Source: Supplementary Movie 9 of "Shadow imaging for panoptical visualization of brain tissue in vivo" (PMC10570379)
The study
The authors fill the fluid between cells in living mouse brain tissue with a fluorescent dye that cannot cross membranes, so that unlabelled cells show up as 'shadows', and test this with ordinary (not super-resolution) microscopes.

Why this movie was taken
It belongs to the tests of the method on a custom-built lattice light-sheet microscope. The sample is a living organotypic hippocampal slice from mouse pups, kept at 37 °C in dye solution (probably 20 µM Calcein; the dye is not stated for this movie). No treatment is described. The dye marks the extracellular space; cell interiors exclude it. The grey scale appears inverted, so dye-filled space is dark and dye-free cell interiors are light. The five panels, left to right, are five depths of one z-stack, labelled z+0 to z+4 µm, repeated over time. Camera rate 80 Hz, z-step 200 nm; printed clock 0 to 4 s over five frames. Scale bar 5 µm.

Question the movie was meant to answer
What can be seen of the tissue at each depth when z-stacks are repeated at high speed, and does anything differ between time points?

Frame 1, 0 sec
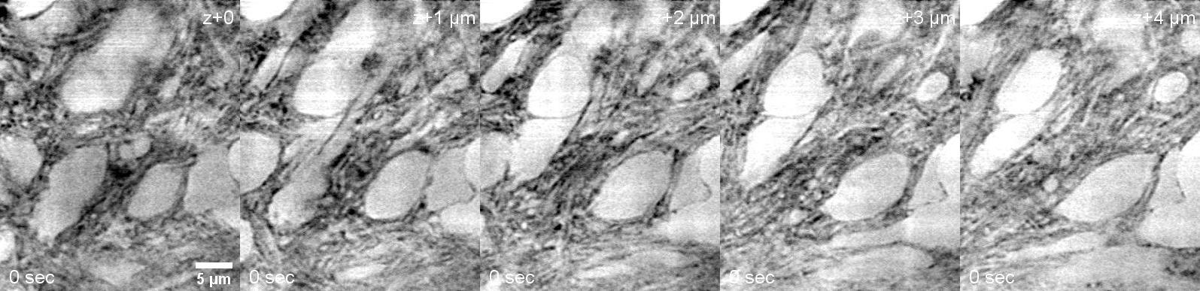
The tissue is a living hippocampal slice in which neuronal cell bodies, and possibly some glia, sit in neuropil, a felt of axons, dendrites, synapses and glial processes. Between them runs the extracellular space, a continuous network of narrow, fluid-filled clefts through which ions, transmitters and metabolites diffuse. The dye is confined to this fluid, so every cell with an intact membrane appears as a shadow, but cell type has to be inferred from shape.

At the start, the cell bodies look intact: smooth somata roughly 8 to 15 µm long exclude dye, with no obvious dye-flooded, leaky soma. Some are less sharply dye-free than others, which could reflect out-of-focus signal as much as dye entry. Across 4 µm of depth, the upper soma comes to abut a second, tapering cell, with only a thin dye-filled cleft separating them. The neuropil between somata is finely mottled with dye, as expected where many thin processes pack together, and elongated processes run in parallel below the lower somata. An oval profile about 5 by 3 µm in the deeper planes is possibly a thick dendrite cut obliquely, or the tip of a small cell body.

One spot stands out: a patch 2 to 3 µm across beside the lower-left soma, just below the paired round profiles, is among the most dye-rich places at z+0 and z+1 µm. It could be a widened pocket of extracellular fluid, or a damaged process or vesicle that has taken dye inside. One time point cannot tell these apart; repeating the stack tests whether it, or any cell or cleft, changes within seconds.

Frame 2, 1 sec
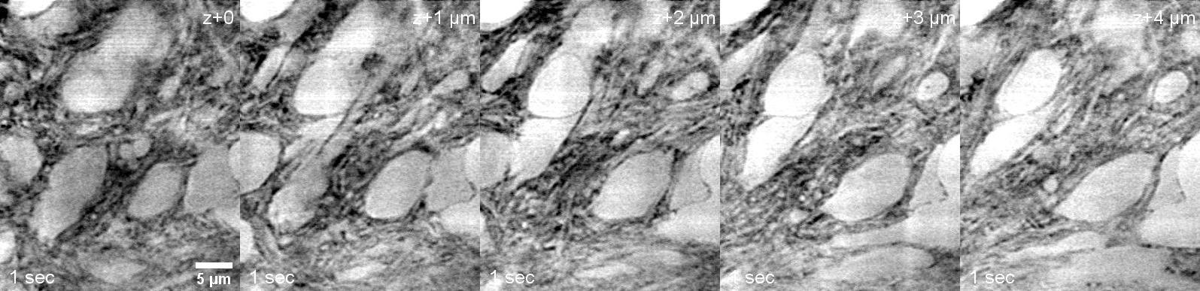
The somata and the larger clefts hold their form over this second, but the dye-rich patch beside the lower-left soma begins to lose its dye signal. It loses about a quarter of its contrast with the surrounding neuropil at z+0 and about a third at z+1 µm, while other dye-filled spaces nearby keep theirs. Two depths changing together, with the neighbouring membranes in place, argue against noise. Dye trapped in a closed compartment and bleaching under the light sheet would do this; a process pushing into a fluid pocket could too.

No cell visibly swells, shrinks or becomes leaky, and the thin cleft between the upper soma and its tapering neighbour stays open. The whole field looks slightly more dye-rich, but cells and clefts shift by similar amounts, as a change of display level or haze would cause, so it is not evidence of dye entry. A small dye should cross a few micrometres of extracellular space in well under a second, so the otherwise steady pattern probably reflects fluid already equilibrated with dye.

Small dye-free profiles bordering the fading patch, below the paired round profiles, look more distinct, and a small dark spot appears inside the oval profile at z+3 µm. Either could come from a fraction of a z-step of focal drift.

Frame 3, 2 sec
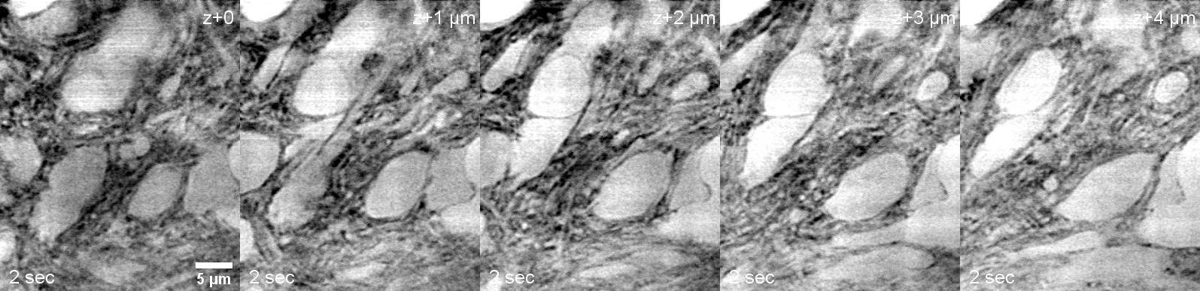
The patch beside the lower-left soma keeps losing dye signal: at z+0 less than half of its starting contrast remains, and at z+1 µm only about a quarter. The loss is one-directional and confined to this place, whereas dye-filled neuropil around it stays as rich as before. Extracellular dye is normally replenished by diffusion as it bleaches (PMC10902105), so a patch that fades alone is probably cut off from that supply, for instance dye inside a damaged process, a bleb or a large vesicle. Real movement of a process into the space is less likely, because bordering structures do not shift with it, but it is not excluded.

Elsewhere the tissue is steady: the somata keep their outlines and the cleft between the upper soma and its tapering neighbour remains open, so there is no sign of cell swelling, although changes below the resolution would be missed. The small profiles below the paired round ones are still present at the edge of the patch, with less contrast as the dye beside them fades. The spot inside the oval profile at z+3 µm is fainter than at 1 sec without a change in the oval's outline, which fits slight axial movement or noise.

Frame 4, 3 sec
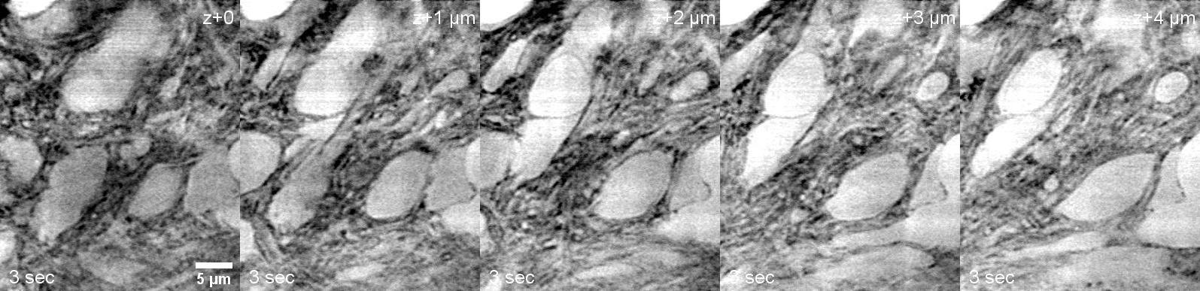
The patch beside the lower-left soma goes on fading, and at z+1 µm it now crosses over: a place that began richer in dye than the neuropil around it has become slightly poorer, as a rounded profile about 3 µm wide starts to emerge. An open pocket of fluid that was simply losing excess dye should settle near its surroundings, not below them. The crossover therefore favours a membrane-bound compartment that held dye and is losing its signal, probably by bleaching. At z+0 about a quarter of the starting contrast is left.

The lower-left soma next to it keeps its outline and gets no greyer relative to the rest of the field over this second, so neither rapid dye entry nor spill of dye from the patch into this cell is visible. It shrinks in the next deeper plane, so the section is probably near its end, where dye around the cell adds out-of-focus signal. The tiny dye-free process beside it also stays. A slow leak cannot be excluded over seconds.

The paired round profiles stay in place, but the boundary between them is less distinct, without displacement. Slight focal shift or noise explains this better than fusion.

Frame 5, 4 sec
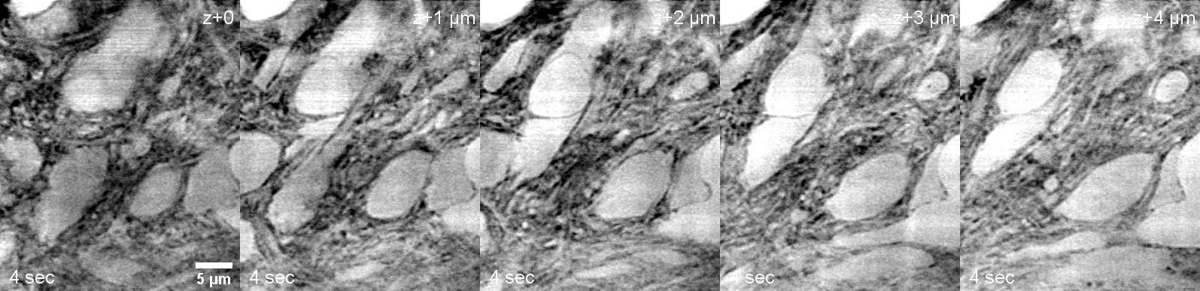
The patch beside the lower-left soma ends the series with its dye signal largely gone: at z+0 about a fifth of its starting contrast remains, and its once solid interior now looks like the mottled neuropil around it. At z+1 µm a rounded profile about 3 µm wide stands clearly poorer in dye than its surroundings. This is the one sustained, localised change that stands out in the movie. Its steady course over four seconds, at two depths and without displacement of its neighbours, fits bleaching of dye sealed in a damaged process, bleb or vesicle, cut off from the exchanging extracellular fluid. Dye efflux or a process moving in remain alternatives.

The rest of the architecture holds. No soma visibly swells, shrinks or selectively fills with dye, the cleft between the upper soma and its tapering neighbour stays open at every depth where it can be seen, and the dye pockets beside the upper soma and the flattened process beneath it persist. The whole tissue has shifted sideways by only about 0.1 µm since the start.

The dark spot inside the oval profile is clear again at z+3 µm, at the same place as at 1 sec. Its return suggests a fixed feature near the focal plane, perhaps a membrane indentation or a cleft just above or below, sampled at slightly different depths; noise could still contribute. No process shows sustained extension or retraction, though slower remodelling over minutes to hours would not register here.

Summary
Cells in this living hippocampal slice, probably mostly neurons at the soma level, are separated by a continuous network of fluid-filled clefts that carries ions, transmitters and metabolites. Intact membranes keep the dye in that fluid, so cells and processes appear as shadows.

At 0 s, smooth somata roughly 8 to 15 µm long lie in dye-mottled neuropil. With depth, the upper soma comes to abut a tapering cell across one thin cleft, and an oval profile, possibly a dendrite, comes into view. A very dye-rich patch 2 to 3 µm across lies beside the lower-left soma at z+0 and z+1.

From 0 to 4 s, the patch steadily loses its dye signal. Its contrast with the surrounding neuropil at z+0 falls to about three quarters, two fifths, a quarter and a fifth of the start at successive seconds; at z+1 it becomes poorer in dye than its surroundings by 3 s and is left as a rounded profile. Everything else keeps its architecture: no soma visibly swells, shrinks or selectively takes up dye, and the clefts keep their course. The whole field looks more dye-rich, mostly in the first second, but cells and clefts shift by similar amounts, so this is probably a display or background effect. Sideways drift is about 0.1 µm. Small variations, such as the spot in the oval profile, fit slight focal shifts or noise.

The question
The movie answers the first half clearly. Every time point resolves somata, the larger clefts and many neuropil processes. The z+0 plane shows the paired round profiles and the lower-left soma; z+1 shows a long, straight process running from beside the upper soma toward that lower-left soma; z+2 to z+4 show the upper soma abutting its neighbour; z+3 and z+4 show the oval profile.

For the second half, the answer is yes, in one place. The patch beside the lower-left soma fades progressively at two depths while other dye-filled spaces, including a similar spot beside the upper soma, largely persist. Cell outlines and clefts show no sustained change. The movie does not report why the patch fades, and five time points, one second apart, would miss faster events and slow remodelling.

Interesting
1. The fading patch probably holds dye sealed off from the extracellular fluid, in a damaged process, bleb or large vesicle. Open extracellular dye is replenished as it bleaches (PMC10902105), and at z+1 the patch ends below its surroundings, as a closed compartment could. The fading is certain, the cause is not: dye efflux or a process moving in are alternatives. Varying the light dose, pausing the illumination and adding a membrane label would separate them; bleaching should follow dose, and a sealed compartment should not recover.

2. A dye-rich spot, roughly 2 to 3 µm across, sits beside the upper soma at z+1 and keeps most of its contrast under the same imaging. It is therefore more likely a widened extracellular pocket exchanging dye with its surroundings, though a leaky process open to the fluid is possible. Targeted bleaching should show rapid recovery if it is open.

3. The upper soma and its tapering neighbour are separated by a single thin cleft, with no glial process resolved between them (z+2 to z+4, all times). Such contact could favour local ion sharing. The apposition is clear, but thin glial sheets may be unresolved. Labelled astrocytes or correlative electron microscopy would test it.

4. The spot inside the oval profile at z+3 is clear at 1 and 4 s and faint at 2 and 3 s. It may be a membrane indentation, a neighbouring cleft or, less likely, an endocytic compartment holding dye. Confidence is low. Finer z-steps with drift correction, then dye washout, would help.

